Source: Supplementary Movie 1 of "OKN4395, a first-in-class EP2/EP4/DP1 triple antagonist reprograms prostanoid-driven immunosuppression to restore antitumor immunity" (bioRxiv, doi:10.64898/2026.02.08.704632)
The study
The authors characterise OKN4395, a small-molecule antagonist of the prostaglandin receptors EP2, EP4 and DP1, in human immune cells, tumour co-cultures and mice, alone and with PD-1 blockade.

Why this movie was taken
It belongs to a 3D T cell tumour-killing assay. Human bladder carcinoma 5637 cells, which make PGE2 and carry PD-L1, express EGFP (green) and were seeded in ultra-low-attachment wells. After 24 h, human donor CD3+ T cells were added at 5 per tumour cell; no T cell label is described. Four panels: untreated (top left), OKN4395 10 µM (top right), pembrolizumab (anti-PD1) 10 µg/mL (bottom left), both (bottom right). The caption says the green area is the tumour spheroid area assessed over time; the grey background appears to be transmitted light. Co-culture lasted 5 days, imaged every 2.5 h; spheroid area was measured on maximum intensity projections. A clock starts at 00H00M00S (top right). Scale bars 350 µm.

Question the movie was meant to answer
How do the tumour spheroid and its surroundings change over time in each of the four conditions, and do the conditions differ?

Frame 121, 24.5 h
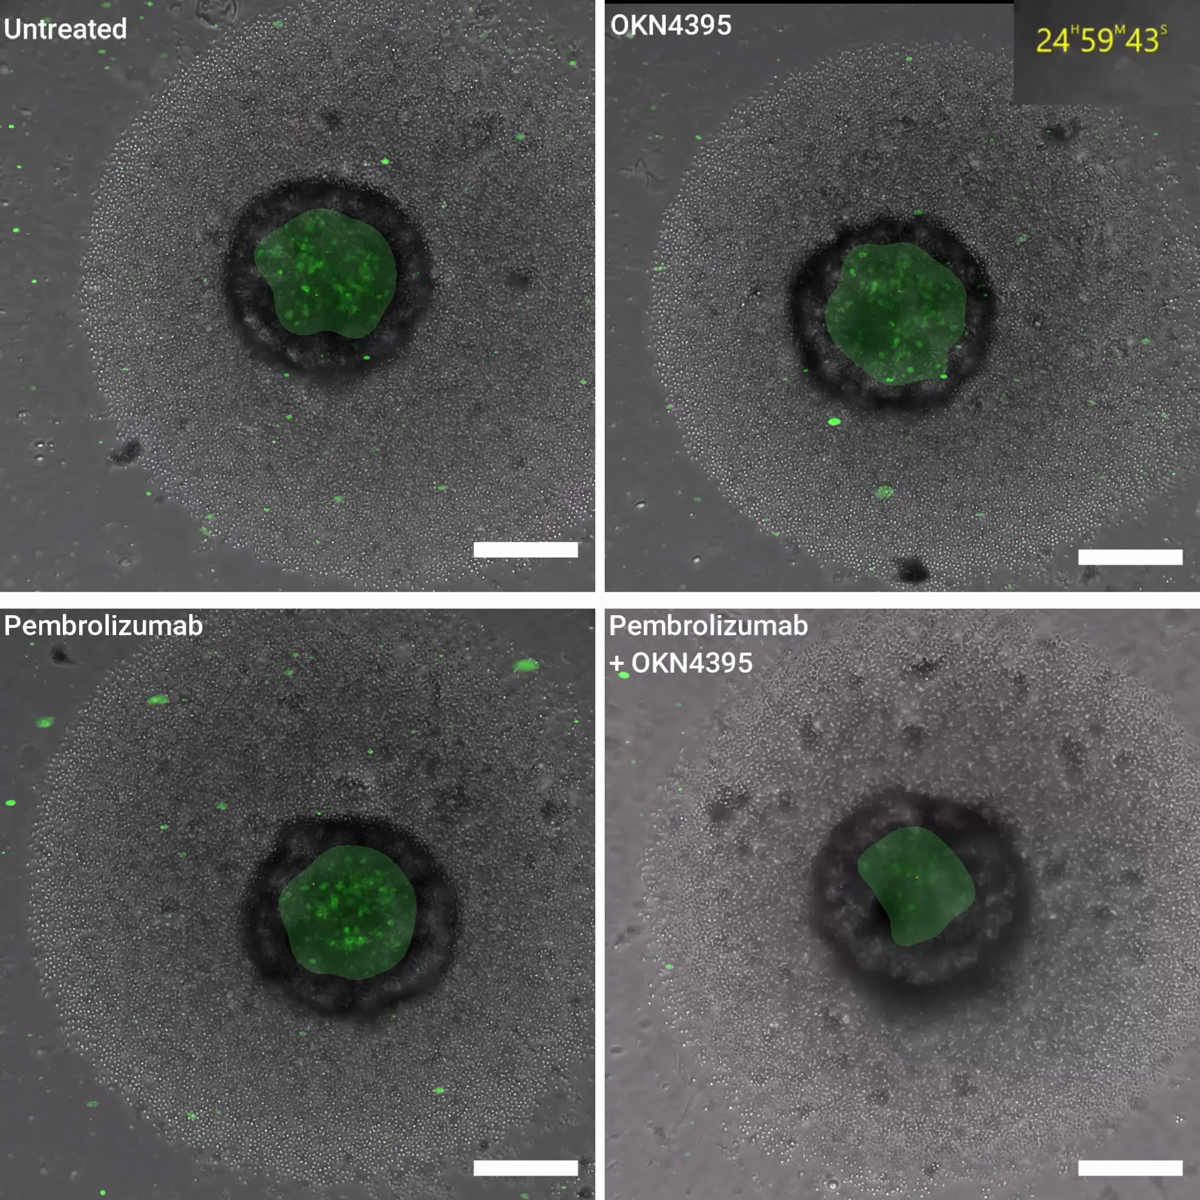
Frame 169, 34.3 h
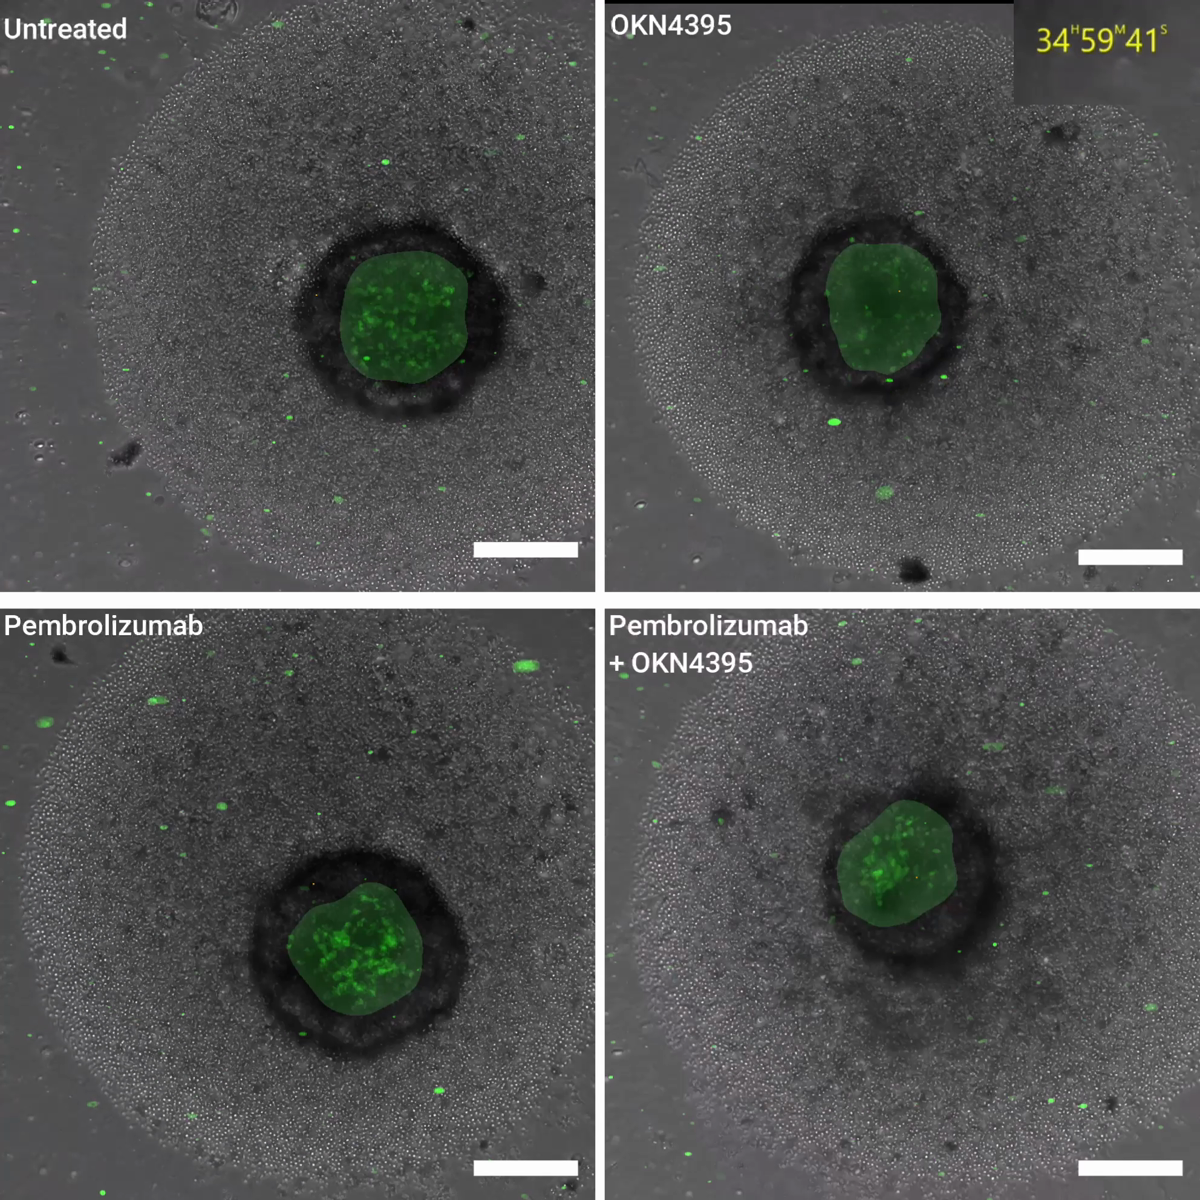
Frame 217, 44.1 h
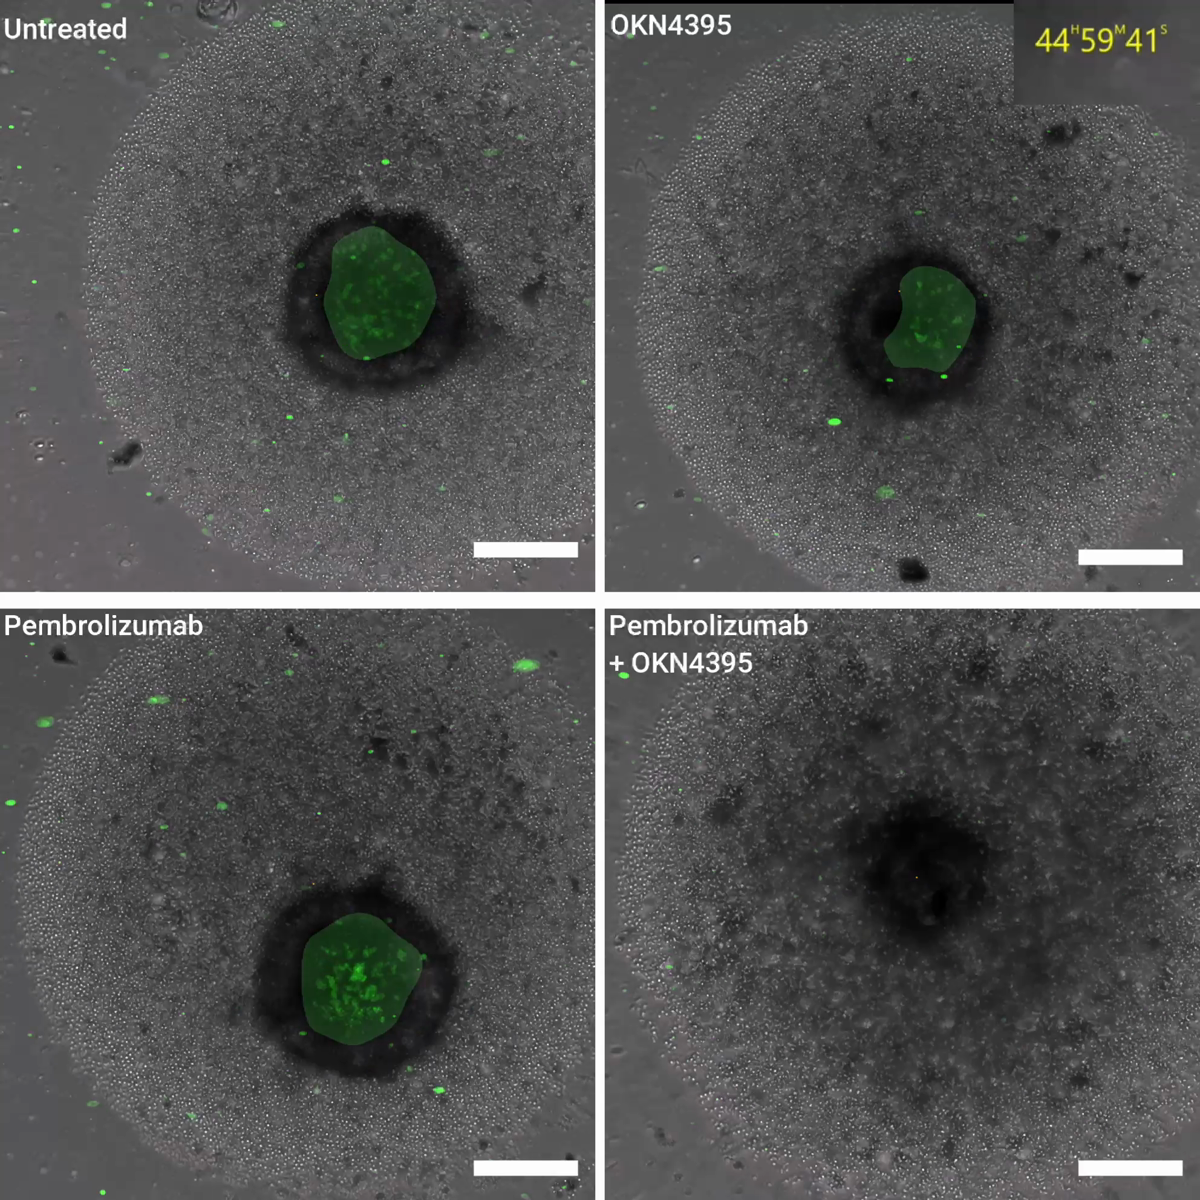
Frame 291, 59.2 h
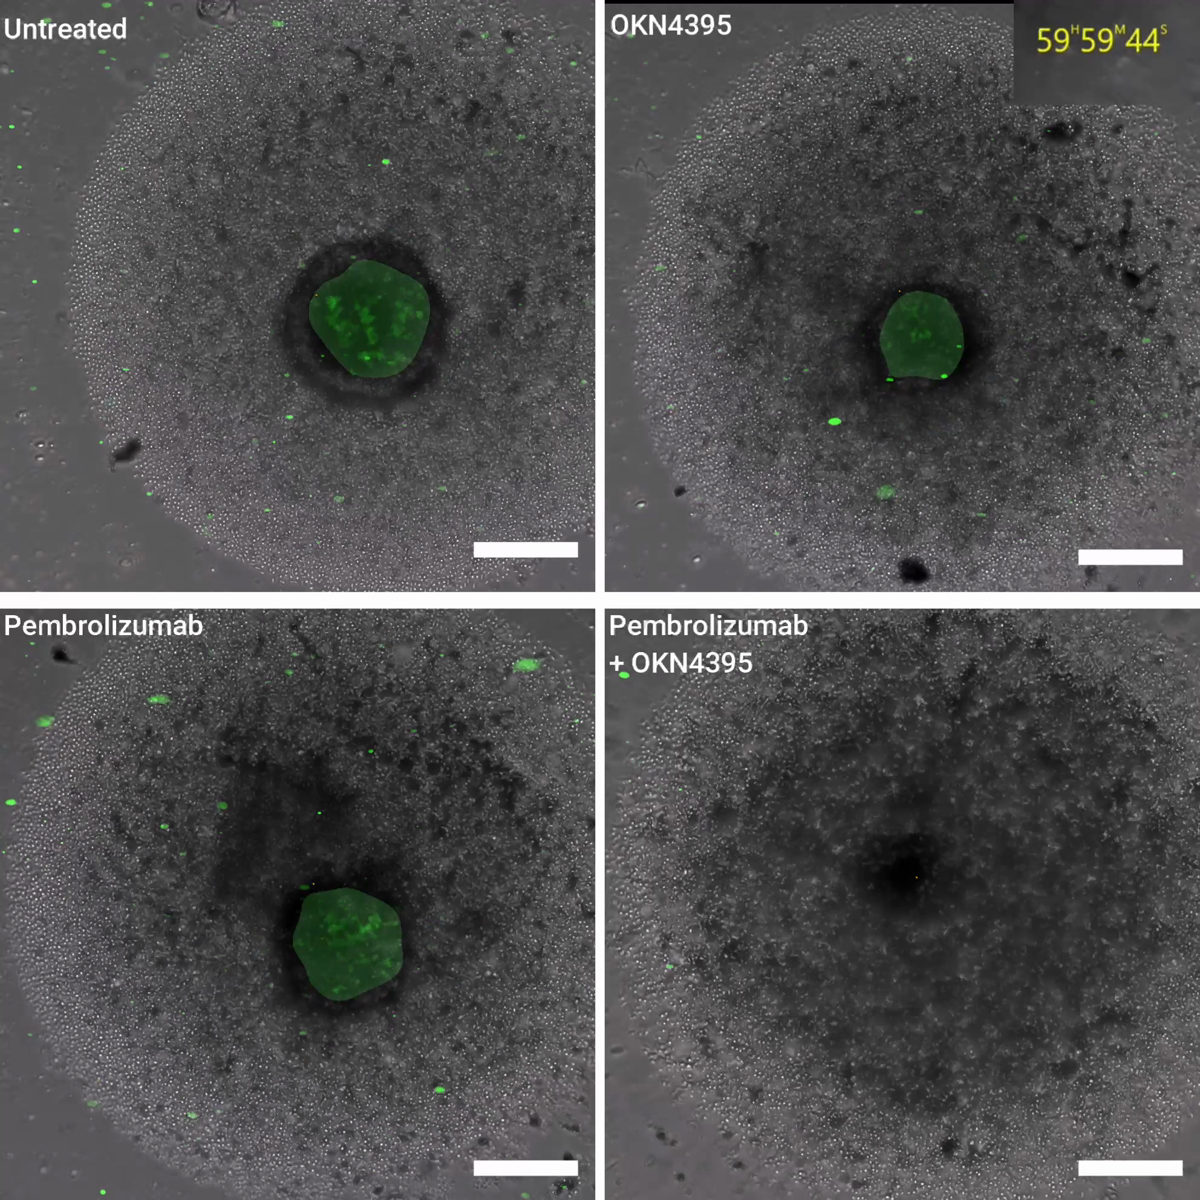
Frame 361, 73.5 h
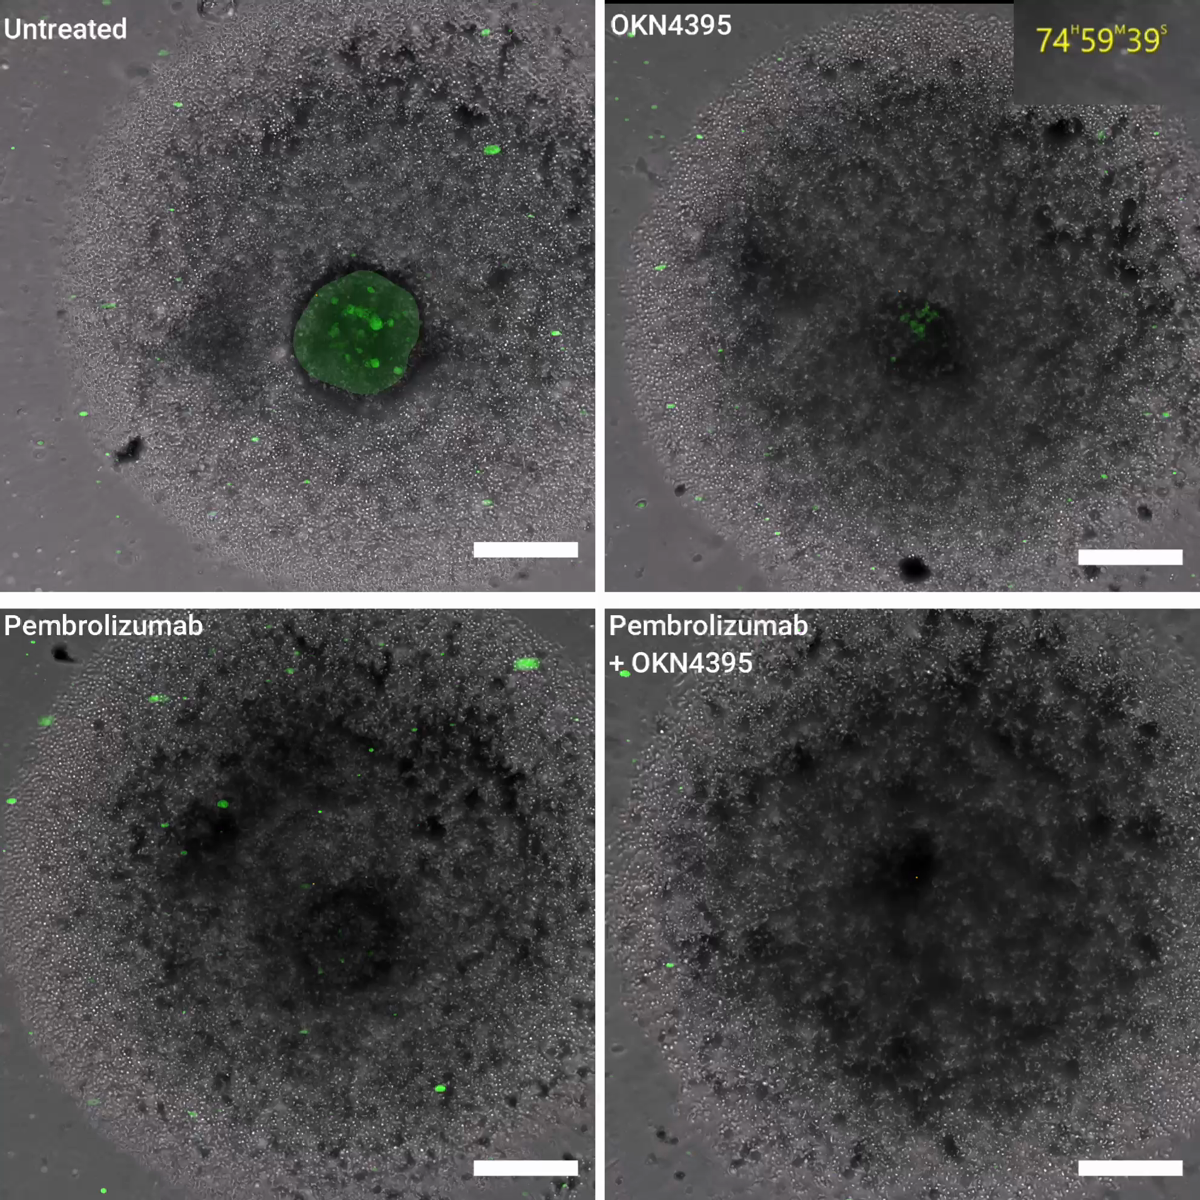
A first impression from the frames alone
The two single drugs give differently shaped tumour-loss curves: early and incomplete with OKN4395, late and more complete with pembrolizumab. Seen: the OKN4395 body narrows from about 30 h and its EGFP area falls step by step to zero by 65 h, but EGFP-positive cells remain visible there. The pembrolizumab body hardly changes for two days, sheds a dark mass at about 52.5 h, then loses its EGFP area by about 72.5 h, with only faint specks to 77.5 h. Known: prostaglandin signalling can restrain T cells from the start of stimulation, whereas PD-1 rises on conventional T cells after activation. Inference: the drugs may release successive brakes, prostaglandin on priming and PD-1 on sustained killing, so the combination would be both early and complete. One well per condition makes this a hypothesis.

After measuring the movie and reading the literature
Two drugs' tumour-loss timing: one well, not average
In one filmed well per drug, a prostaglandin blocker shrinks the tumour ball earlier but leaves a few tumour cells while anti-PD-1 acts later and leaves none detectable, yet the paper's three-donor averages show no such early lead and already plot the late difference.

What the mechanism needs first: a repeated onset gap and staggered drug addition. The first comes out against it in the paper's averages, and the second cannot be done here.

The observation itself stands, for one well per drug. The movie has 48 real time points, and the smooth green patch is the authors' mask. The OKN4395 mask peaks at 25 h and has halved by about 45-50 h; the pembrolizumab mask holds until about 42.5 h and then declines. Fitted breaks are 26 h and 42.5 h, in that order in 200 of 200 resamples, with similar slopes. Transmitted light gives the same order but does not resolve it.

The first reader was also right that the OKN4395 well is not fully cleared. From 82.5 h on, a small cluster of changing EGFP sits where the tumour was, above 20 px at 10 of 15 time points and brighter than all 60 control discs in its panel; pembrolizumab shows none at 15 of 15, though 6 of those are defocused. The same measurement finds the surviving untreated tumour at 15 of 15. Most other green dots in the OKN4395 panel are fixed specks. The mask's drop to zero therefore means that the software lost the tumour, not that every tumour cell was gone.

The interpretation does not survive the source paper. Fig 4F averages three donors in duplicate. There pembrolizumab, not OKN4395, falls slightly first at 25-37 h; the two are level at about 40-47 h; OKN4395 is lower at about 50-80 h; then pembrolizumab goes on to zero near 107 h while OKN4395 levels off with large error bars. So the late difference in clearance is already plotted, although the text calls the drugs similar, and the early lead is a feature of these wells.

Some evidence leans the other way. OKN4395 does lead in mid-course in the averages, and at low stimulation only OKN4395 helps in 2D. But in mice PGE2 spares priming and limits later effector expansion (PMC11078747), the opposite of the proposed order. Spheroid killing by T cells is known to vary widely in timing (PMC9166723), which is the plainer reading, though variation between these wells is inferred, not measured. My earlier point that the untreated well starts before pembrolizumab holds in only 78% of resamples.

Side point: areas by the scale bar are about three times the Fig 4F axis. Per-well clearance times would be the cheapest next test.

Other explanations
1. Successive brakes, prostaglandin first and PD-1 later (about 5%). For: order in the movie; OKN4395 lower at 50-72 h in Fig 4F; in 2D at low stimulation only OKN4395 helps, at higher stimulation both do, so pembrolizumab may need more activated cells. Against: pembrolizumab falls first in Fig 4F at 25-37 h; the paper calls both single drugs similar at day 2 in 2D under higher stimulation; in mice PGE2 spared priming and limited later effector expansion (PMC11078747), the reverse order in another system.
2. A real but mechanism-free difference in course: OKN4395 a little faster in mid-course and less complete, pembrolizumab more complete (about 35% that it would hold with more donors; overlaps with the main reading, which concerns onset). For: residue 10 of 15 against 0 of 15 time points; Fig 4F at 120 h about 7,000 um2 against 0. Against: one well each; large error bars in Fig 4F; no test shown; 6 of 15 pembrolizumab points defocused. The Fig 4F plateau (SEM about 0.6 of mean) would fit about 2 of 6 wells uncleared (expected 0.63; inference, the unit of the SEM is not stated).
3. Imaging or mask artefact alone (about 10%). For: masks vanish in one step, areas jump, and the transmitted-light breaks overlap. Against: the dark OKN4395 body visibly narrows at 35-62 h.

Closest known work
Nearest: source preprint Fig 4F (opened): same assay and conditions, averaged. Left over beyond it: only that in 1 of 1 filmed OKN4395 well a few EGFP cells remain after the plotted area would read zero.
PMC5685710 (opened): EP2/EP4 antagonists plus anti-PD-1 on human tumour T cells, additive; no time order.
PMC9166723 (opened): spheroid killing by T cells varies widely in time and outcome; mouse cells, no drugs.
PMC11078747 (opened): PGE2 limits effector expansion and spares priming; mouse, in vivo; against the proposed order.
PMC10408683 (opened at passages): dual EP2/EP4 antagonist enhances anti-PD-1 in mice; no ordering.
PMC8748690 (opened at passages): A2AR suppresses killing in spheroids, anti-PD-1 placed at priming; different receptor.
PMC4649389 (not opened, listed): EP4 antagonist plus checkpoint inhibitors in mice.

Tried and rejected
1. My own first conclusion that the OKN4395 residue is only fixed specks: rejected after matched control discs and enlarged views. 2. Untreated breaking before pembrolizumab as decisive: weakened by bootstrap. 3. Mask zero as time of death: rejected. 4. Dark-body onset as confirmation: intervals too wide, and the script stopped on the combination. 5. Absolute EGFP integral: compressed overlay, shifting focus. 6. Strict speck matching: unreliable.

